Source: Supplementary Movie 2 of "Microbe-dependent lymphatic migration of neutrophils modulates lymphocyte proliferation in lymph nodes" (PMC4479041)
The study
The authors inject killed, fluorescently labelled Staphylococcus aureus particles into mouse ear skin and follow what the recruited neutrophils do afterwards, using photoconvertible reporter mice, flow cytometry and two-photon imaging.

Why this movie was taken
It is part of the live imaging of neutrophils around lymphatic vessels in inflamed skin. Bone marrow from Lysozyme M GFP mice was transferred into an albino C57BL/6 recipient 24 hours earlier, so nearly all fluorescent cells in the ear should be neutrophils (green). The ear was imaged 4 hours after S. aureus injection. White: LYVE-1, lymphatic endothelium, labelled by injected antibody. Blue: both collagen (second harmonic) and S. aureus particles. Coloured lines (red in the caption) are computed neutrophil tracks. Single panel, a projection of a volume of 137 x 137 x 14 µm; tick marks 10 µm apart. The printed clock (days:hours:min:seconds) runs from 0 to about 19.5 min over 40 frames, about 30 s apart on average.

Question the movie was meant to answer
How do neutrophils behave relative to the lymphatic vessels and to the S. aureus particles in inflamed skin?

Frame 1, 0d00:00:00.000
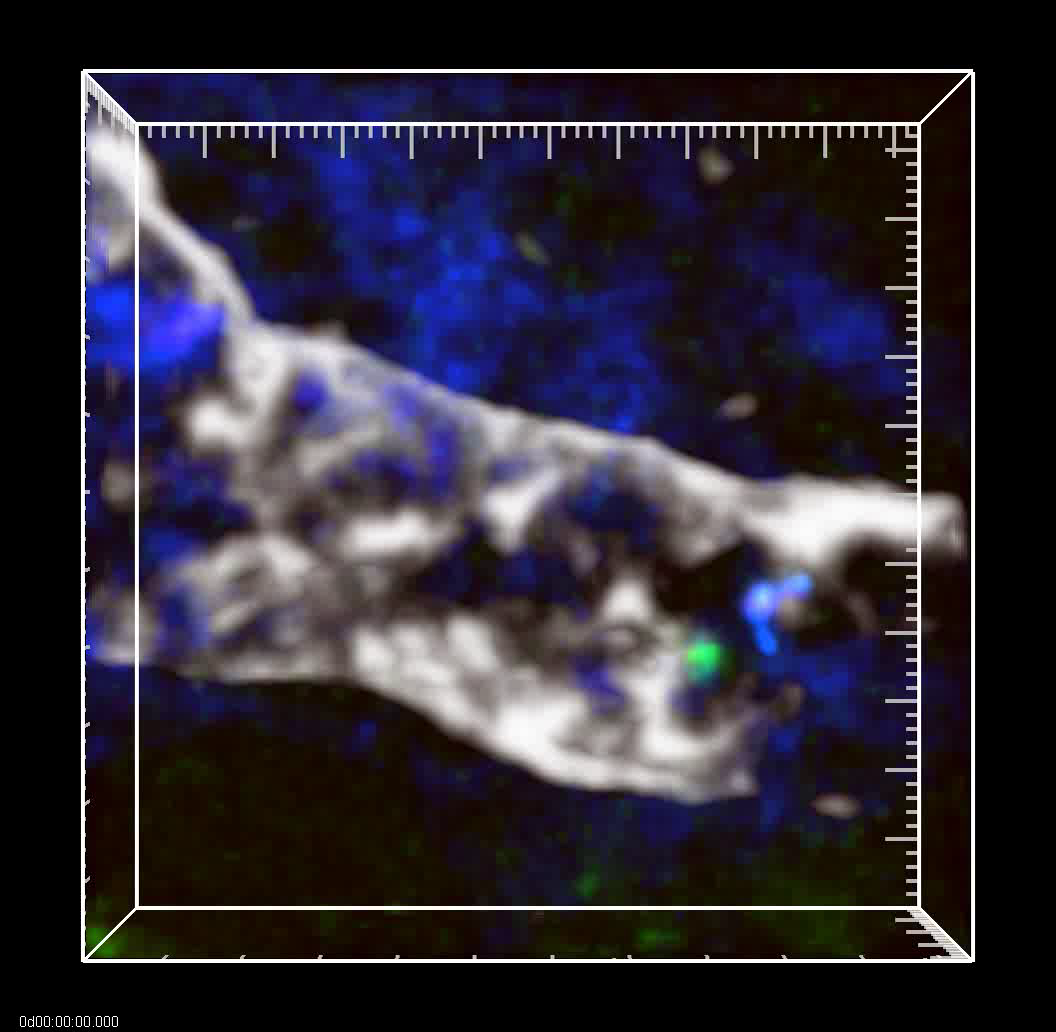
The tissue is inflamed ear dermis crossed by an initial lymphatic, the absorptive vessel that drains fluid and cells toward the lymph node. LYVE-1 outlines its endothelium as a sac roughly 50 µm wide, with strong edges and a patchy face between them, and the wall signal is interrupted at one end. In other work, such capillaries have overlapping endothelial flaps joined by discontinuous button junctions and only a sparse basement membrane, so leukocytes can squeeze in. The patchiness may reflect this thin wall, uneven antibody labelling or a vessel cut by the 14 µm volume, so the gap need not be a real opening.

Neutrophils normally leave blood venules, crawl through collagen toward microbial and host attractants, and engulf bacteria. The experiment asks whether they also approach and enter lymphatics, perhaps carrying S. aureus.

Four hours after injection, one clear LysM-GFP neutrophil lies against the endothelium at the interrupted end, compact and rounded rather than stretched as in fast crawling. About 10 µm away sits a compact, bright cluster, probably S. aureus particles, since collagen sharing that channel looks diffuse. The two are separate, so there is no sign of uptake of that cluster yet. The projection cannot establish whether either is inside the lumen, and one frame cannot show migration.

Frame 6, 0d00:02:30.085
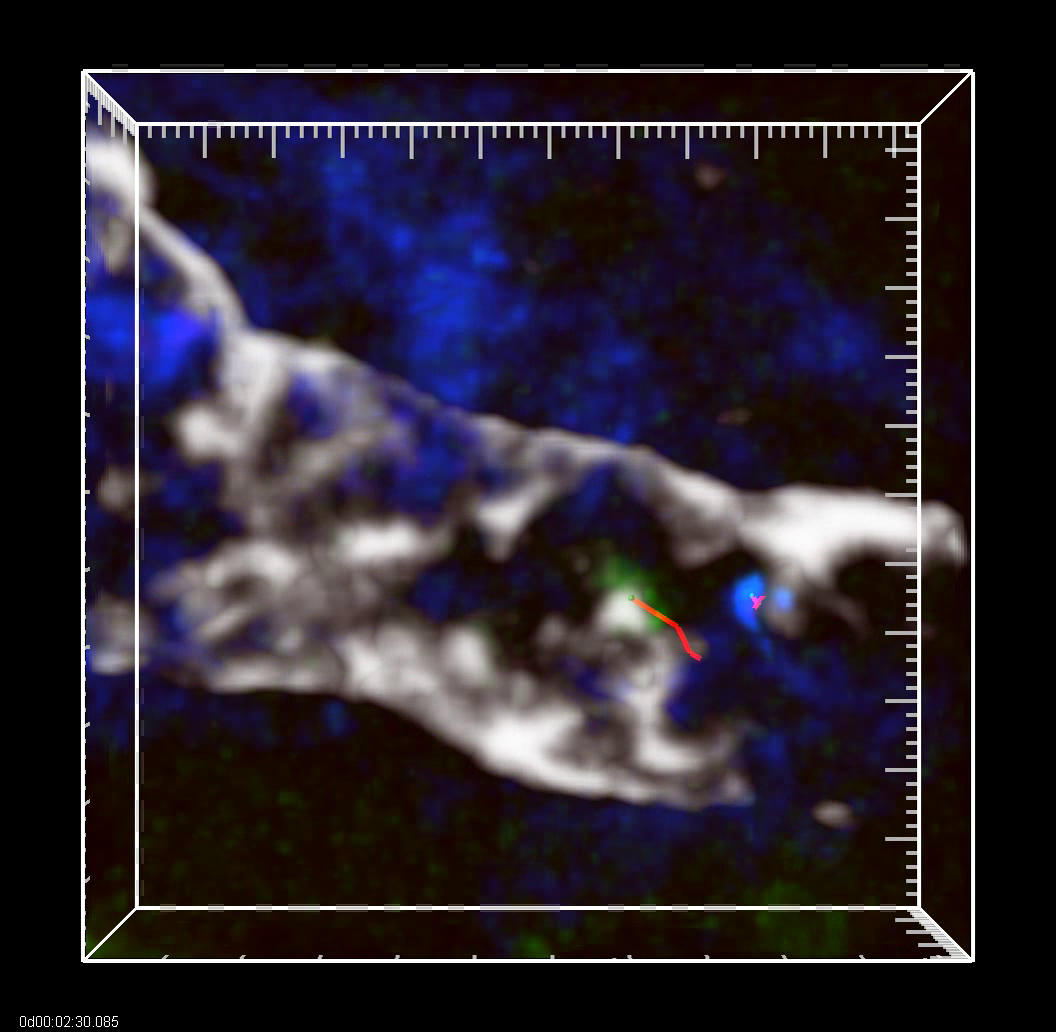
The neutrophil has gone from pausing to crawling. For roughly the first 90 seconds it stays almost in place beside the endothelium, changing only its outline, then it moves about 12 µm in the last minute and covers most of that in the final 30 seconds, at roughly 15 µm/min. That is fast but plausible for the amoeboid migration described in other tissues, where actin pushes the front and myosin contracts the rear. As it moves, the cell loses its compact shape and its GFP becomes dimmer and more spread out, which fits stretching, a change in depth, or both.

It travels away from the S. aureus cluster, along a LYVE-1-bright patch toward the middle of the vessel's outline. It therefore was not homing on that cluster here, though whether it is entering the lumen or crawling over the wall remains unresolved.

The cluster stays in place but goes from branched to a rounder clump beside a small spot. Killed particles cannot move themselves, so an unlabelled phagocyte may be handling them, although drift out of the imaged depth could look similar.

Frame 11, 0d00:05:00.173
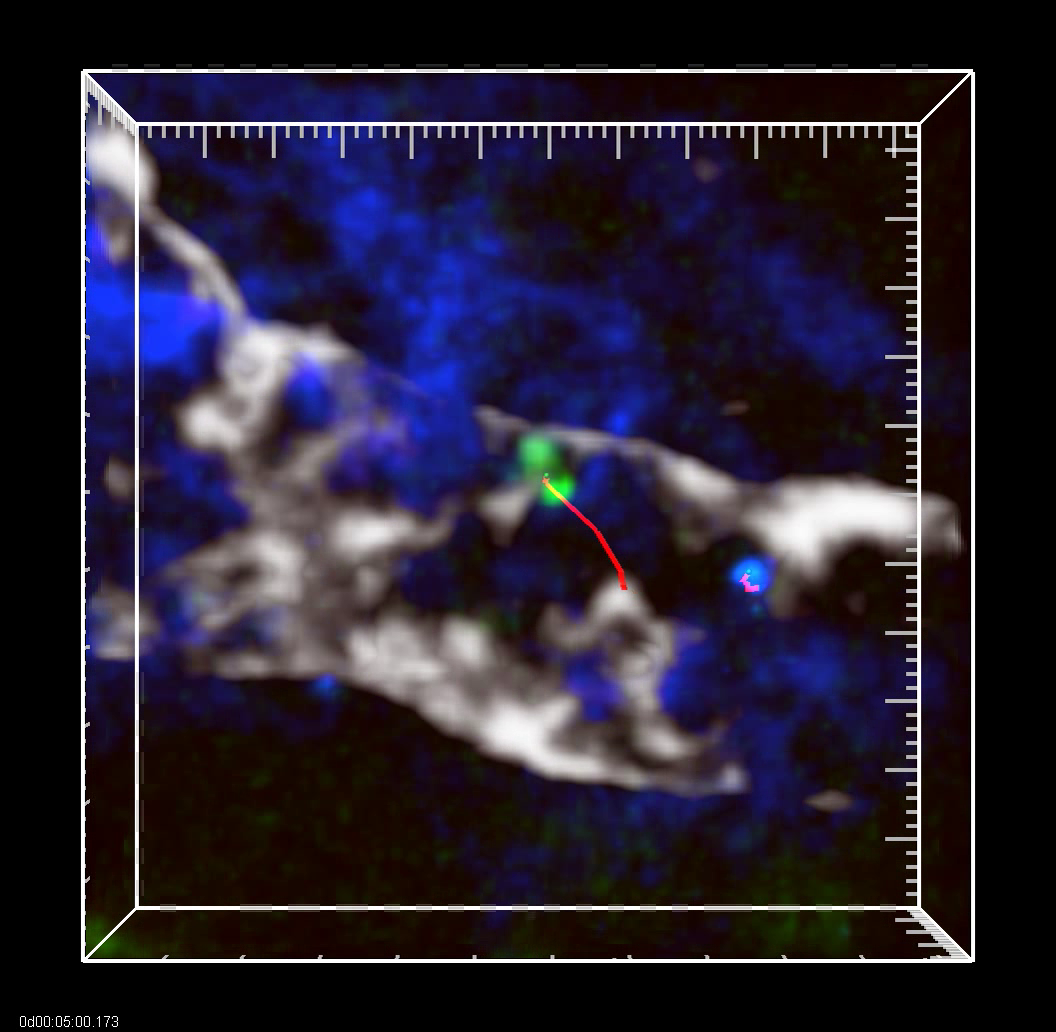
The neutrophil crosses the vessel's width to the opposite endothelium in a short burst, then slows at the wall. For about a minute it hardly advances, but GFP extends past the LYVE-1-bright patch, probably a leading protrusion preceding the cell body. The body then follows, covering about 17 µm between 3:30 and 4:30 and peaking near 20 µm/min. Its GFP becomes compact and bright again, so the earlier dimming was temporary, from stretching or depth.

Crossing the LYVE-1-poor space suits crawling inside the lumen, but a path above or below it would project the same way. Lymph flow alone would more likely carry it along the vessel. At the far wall the cell has two lobes joined by a waist, perhaps a new protrusion or the start of squeezing; no exit is visible.

A second, fainter GFP-positive cell, probably another neutrophil, appears within the outline and fades, likely passing through the imaged depth. The S. aureus cluster stays behind, still apparently unengaged by GFP-positive cells.

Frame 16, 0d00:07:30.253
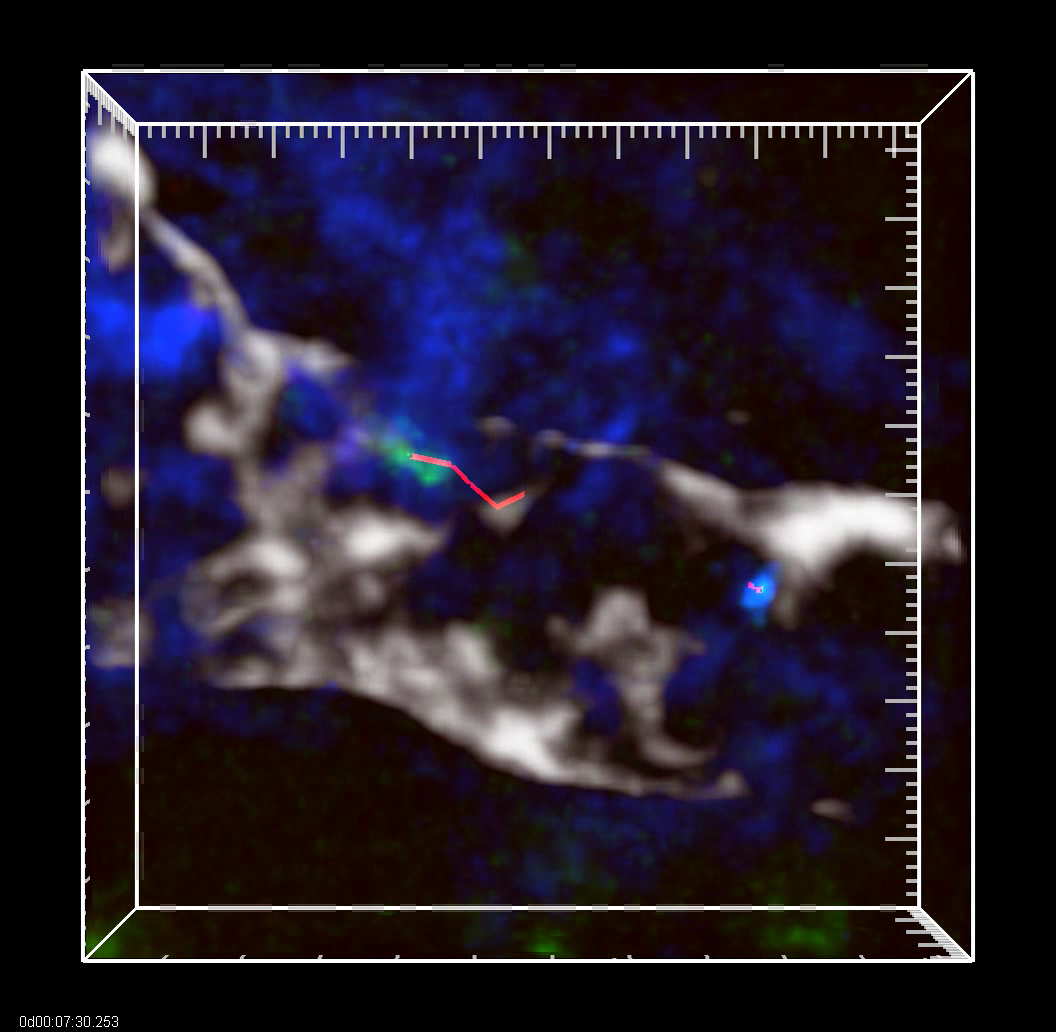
The neutrophil turns at the wall and crawls along the vessel's long axis, still away from the S. aureus cluster. The two lobes at 5:00 were therefore more likely a change of leading edge than the start of an exit. A dim extension first reaches out while a brighter lobe trails. The cell then skirts the small LYVE-1 patch and covers about 20 µm in 2.5 min, a fairly even 8–10 µm/min, or roughly half its earlier peak.

Its bending, splitting into lobes and stretching suggest amoeboid crawling, probably on endothelium or matrix, rather than passive carriage by lymph. Near 7:00 one lobe reaches toward the break in LYVE-1 signal, but the cell does not visibly leave and continues within the projected outline. Its GFP dims and overlaps signal from the collagen/S. aureus channel. Superimposed collagen is the simpler explanation, so this is not evidence of uptake.

The original S. aureus cluster changes shape but barely moves, and no GFP-positive cell engages it.

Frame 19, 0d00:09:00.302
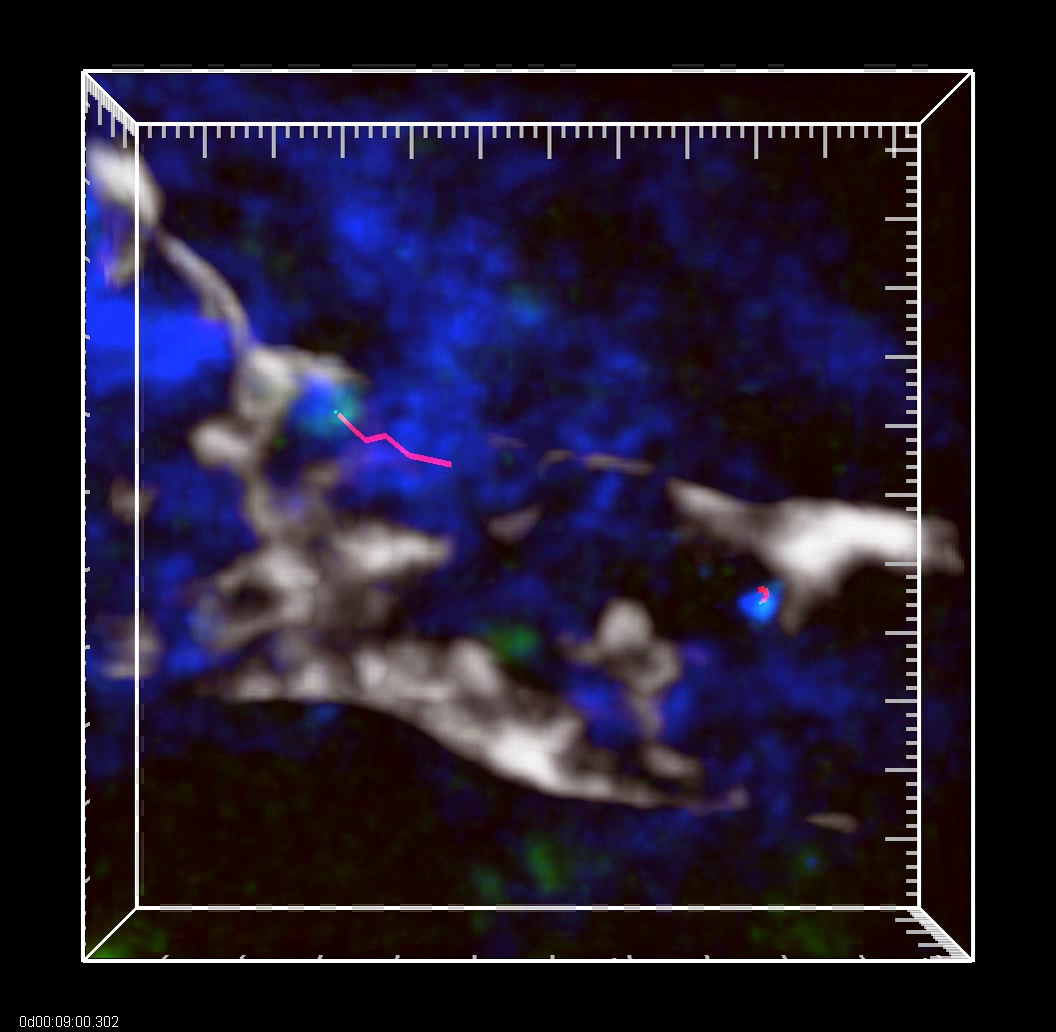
The neutrophil continues along the vessel into a pocket nearly enclosed by LYVE-1-positive endothelium, covering about 13–15 µm in 90 seconds. It advances in steps: it gathers into a compact, bright body at the mouth of the pocket, slows as its GFP dims toward the interior, then moves in fastest over the last 30 seconds, at about 12 µm/min. This rhythm fits amoeboid advance, with a front extended and the rear then pulled in. Faint GFP was already in the pocket, either a long protrusion or another cell at a different depth.

The pocket may be lumen or a fold between endothelial projections; it lies inside the vessel outline seen at 0:00, which favours lumen, but the projection cannot decide. Signal from the collagen/S. aureus channel strengthens over the cell, but surrounding collagen also brightens and the vessel outline shifts, so a change in tissue depth explains this better than uptake.

A faint GFP-positive cell, probably another neutrophil, reappears near the opposite wall, within a few micrometres of where one showed briefly around 4:00. Nearby collagen brightened on both occasions, so this is more likely one sessile cell coming back into the imaged depth than a new arrival. The S. aureus cluster shifts only slightly, along with the adjacent wall, and no separate GFP-positive cell reaches it.

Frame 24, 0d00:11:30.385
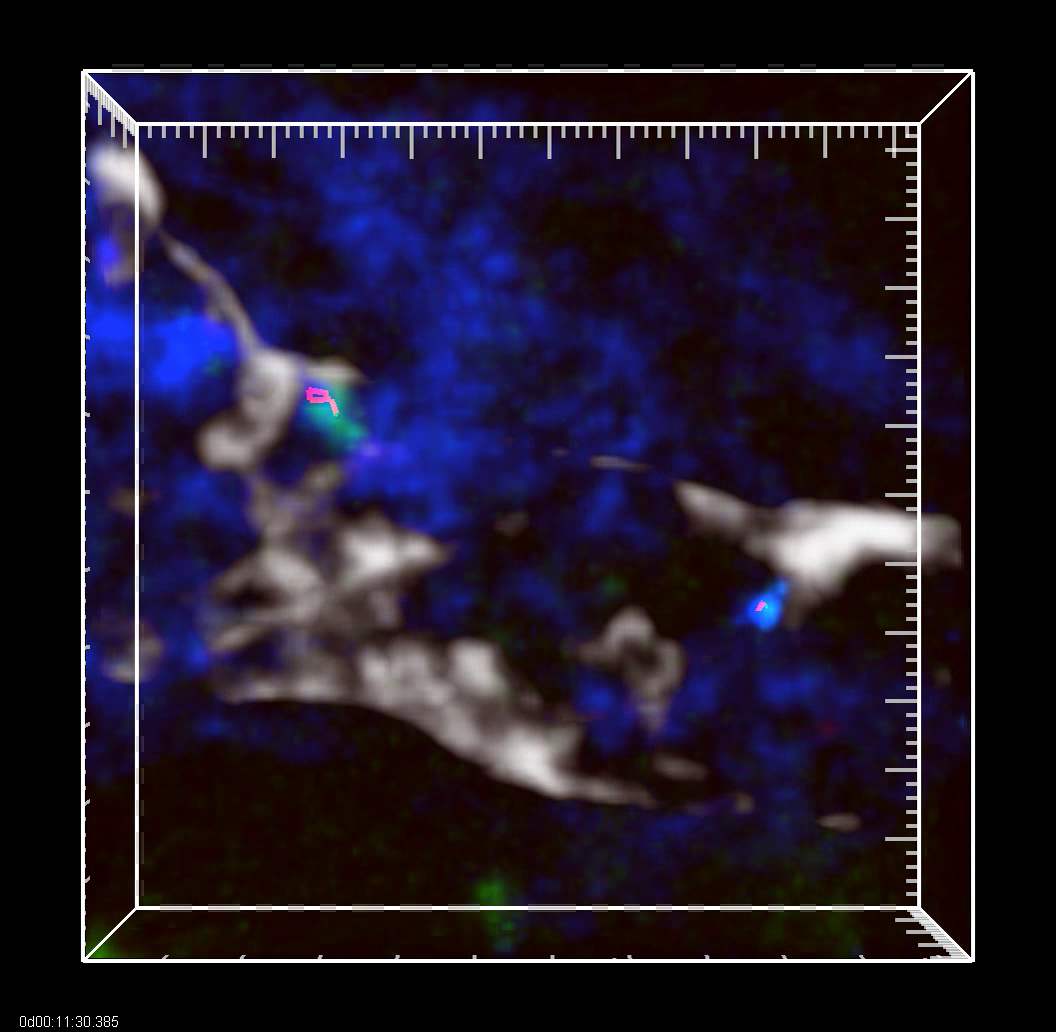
The neutrophil reaches the end of the LYVE-1-lined pocket, stalls and turns back. It advances only about 5 µm deeper by 10:30, with dim GFP, then brightens at 11:00 and stretches toward the mouth by 11:30. Its tracked centre ends almost where it was at 9:00, so this is active repolarisation: probably the old front retracts and actin builds a new one on the opposite side. It may have met a physical dead end or lost its local guidance cue; steady lymph flow would not readily produce such a reversal.

At 10:30 faint GFP appears across the endothelium, perhaps a thin probing protrusion or another cell, but the cell body does not cross.

The collagen/S. aureus signal over the neutrophil weakens as GFP recovers, further favouring overlying collagen over carried particles. Small specks, probably S. aureus particles, show at 9:30–10:00 in the LYVE-1-poor space about 12–16 µm from the original cluster and are gone by 11:00, so a few particles may be loose there or carried by unlabelled cells. The cluster itself reshapes in place.

The faint second cell near the opposite wall fades, probably by leaving the imaged depth. Another GFP-positive cell, probably a neutrophil, brightens by 11:30 in the tissue well outside the vessel.

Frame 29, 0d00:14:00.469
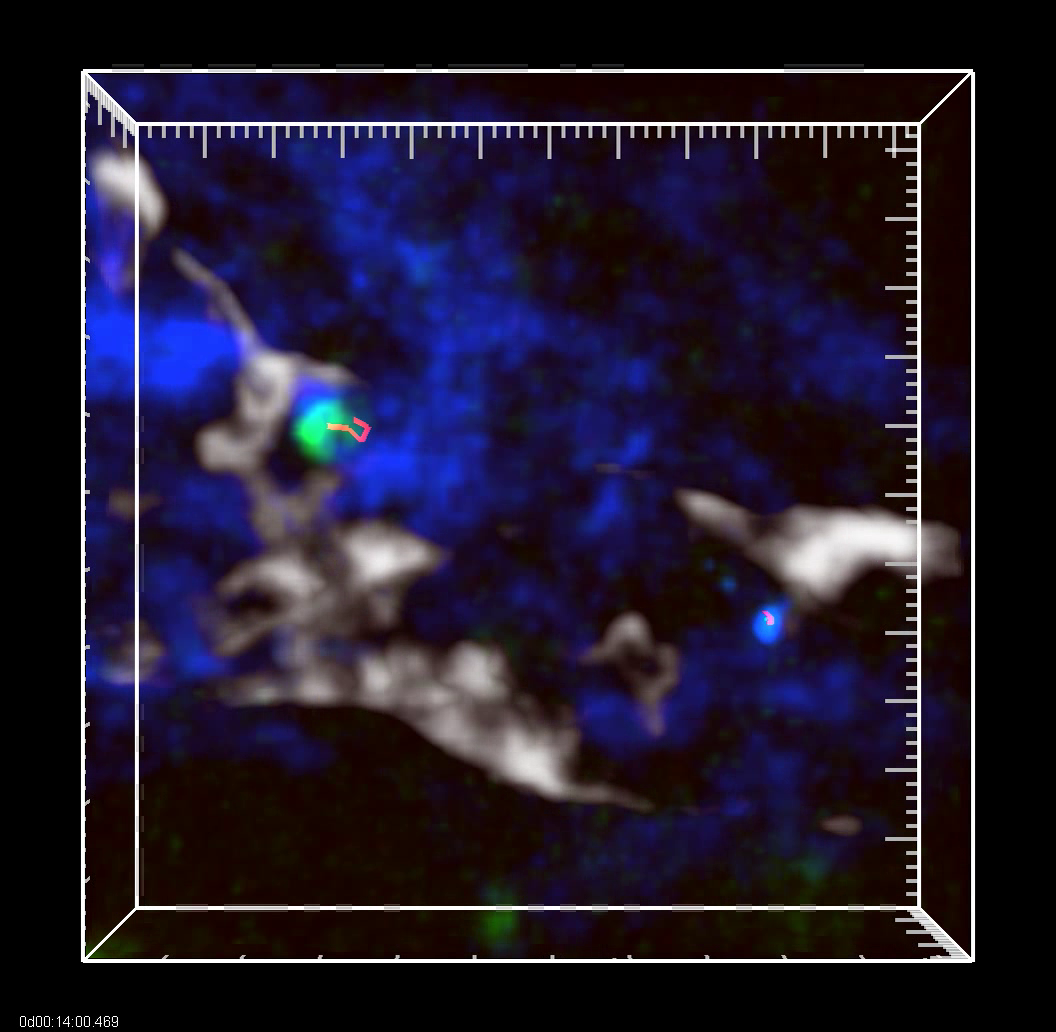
The neutrophil does not follow through on its escape from the pocket: it reverses again and goes back inside. By 12:30 it has moved about 5 µm to the mouth, where it spreads across the opening as two bright lobes, probably competing fronts. It then pulls together as a dimmer, rounder cell and retreats about 7 µm, ending bright and compact near the LYVE-1-positive wall. A second reversal within minutes, at roughly 5 µm/min, suggests local searching or confinement rather than steady guidance, and again argues against passive carriage by lymph.

As the cell leaves the inner pocket, a patch in the collagen/S. aureus channel becomes visible there and strengthens, and the neutrophil returns to lie beside it. The patch could be particles attracting the cell or collagen coming into depth; brightening of nearby collagen keeps the second likely, and uptake is not shown.

The original S. aureus cluster becomes more compact, with tiny spots nearby, possibly shed fragments, but no distinct GFP-positive cell joins it.

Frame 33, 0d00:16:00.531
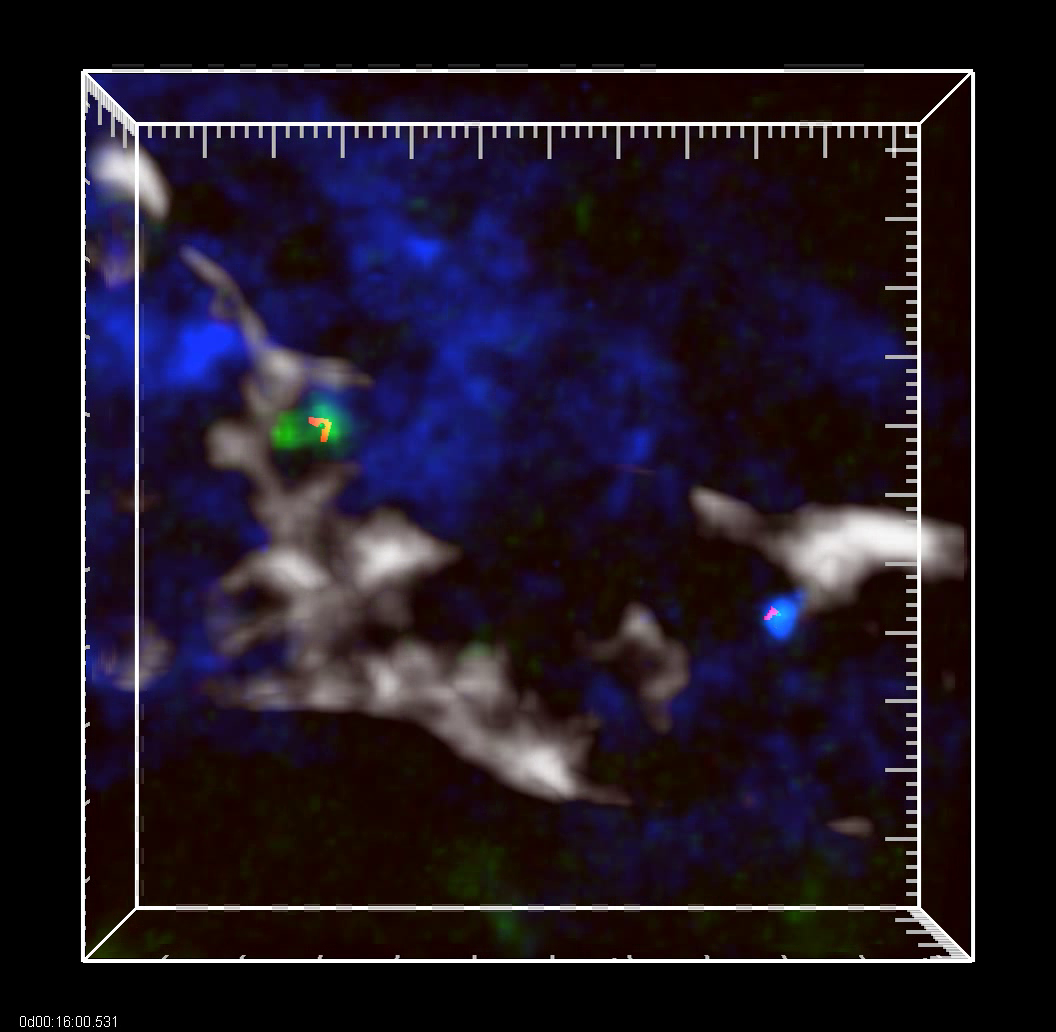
The neutrophil stops travelling but stays active, reshaping within the pocket instead of making a third escape attempt. Its tracked centre wanders only a few micrometres in two minutes, while its compact body becomes two GFP-positive lobes about 5 µm apart, one against the LYVE-1-positive wall and the other facing the mouth. The lobes dim unevenly at 15:30 and brighten again by 16:00, when they remain joined. Opposing protrusions probably compete without either winning, as expected where guidance is weak or space is tight. A second overlapping cell is possible, and the wall-side lobe shows no visible crossing.

The mouth-side lobe overlaps the collagen/S. aureus patch, which weakens by 16:00. That could resemble uptake, but nearby collagen dims too, so a depth change remains simpler.

The original S. aureus cluster broadens slightly and moves with its neighbouring endothelium. Its small satellites turn up farther away, from about 8 µm at 14:00 to 12–14 µm by 15:00–15:30, in the LYVE-1-poor space, before fading from view at 16:00. They are therefore more likely to have drifted off or been carried by an unlabelled cell than to have rejoined the cluster. They are too few and intermittent to follow one by one, and no GFP-positive cell is seen clearing them.

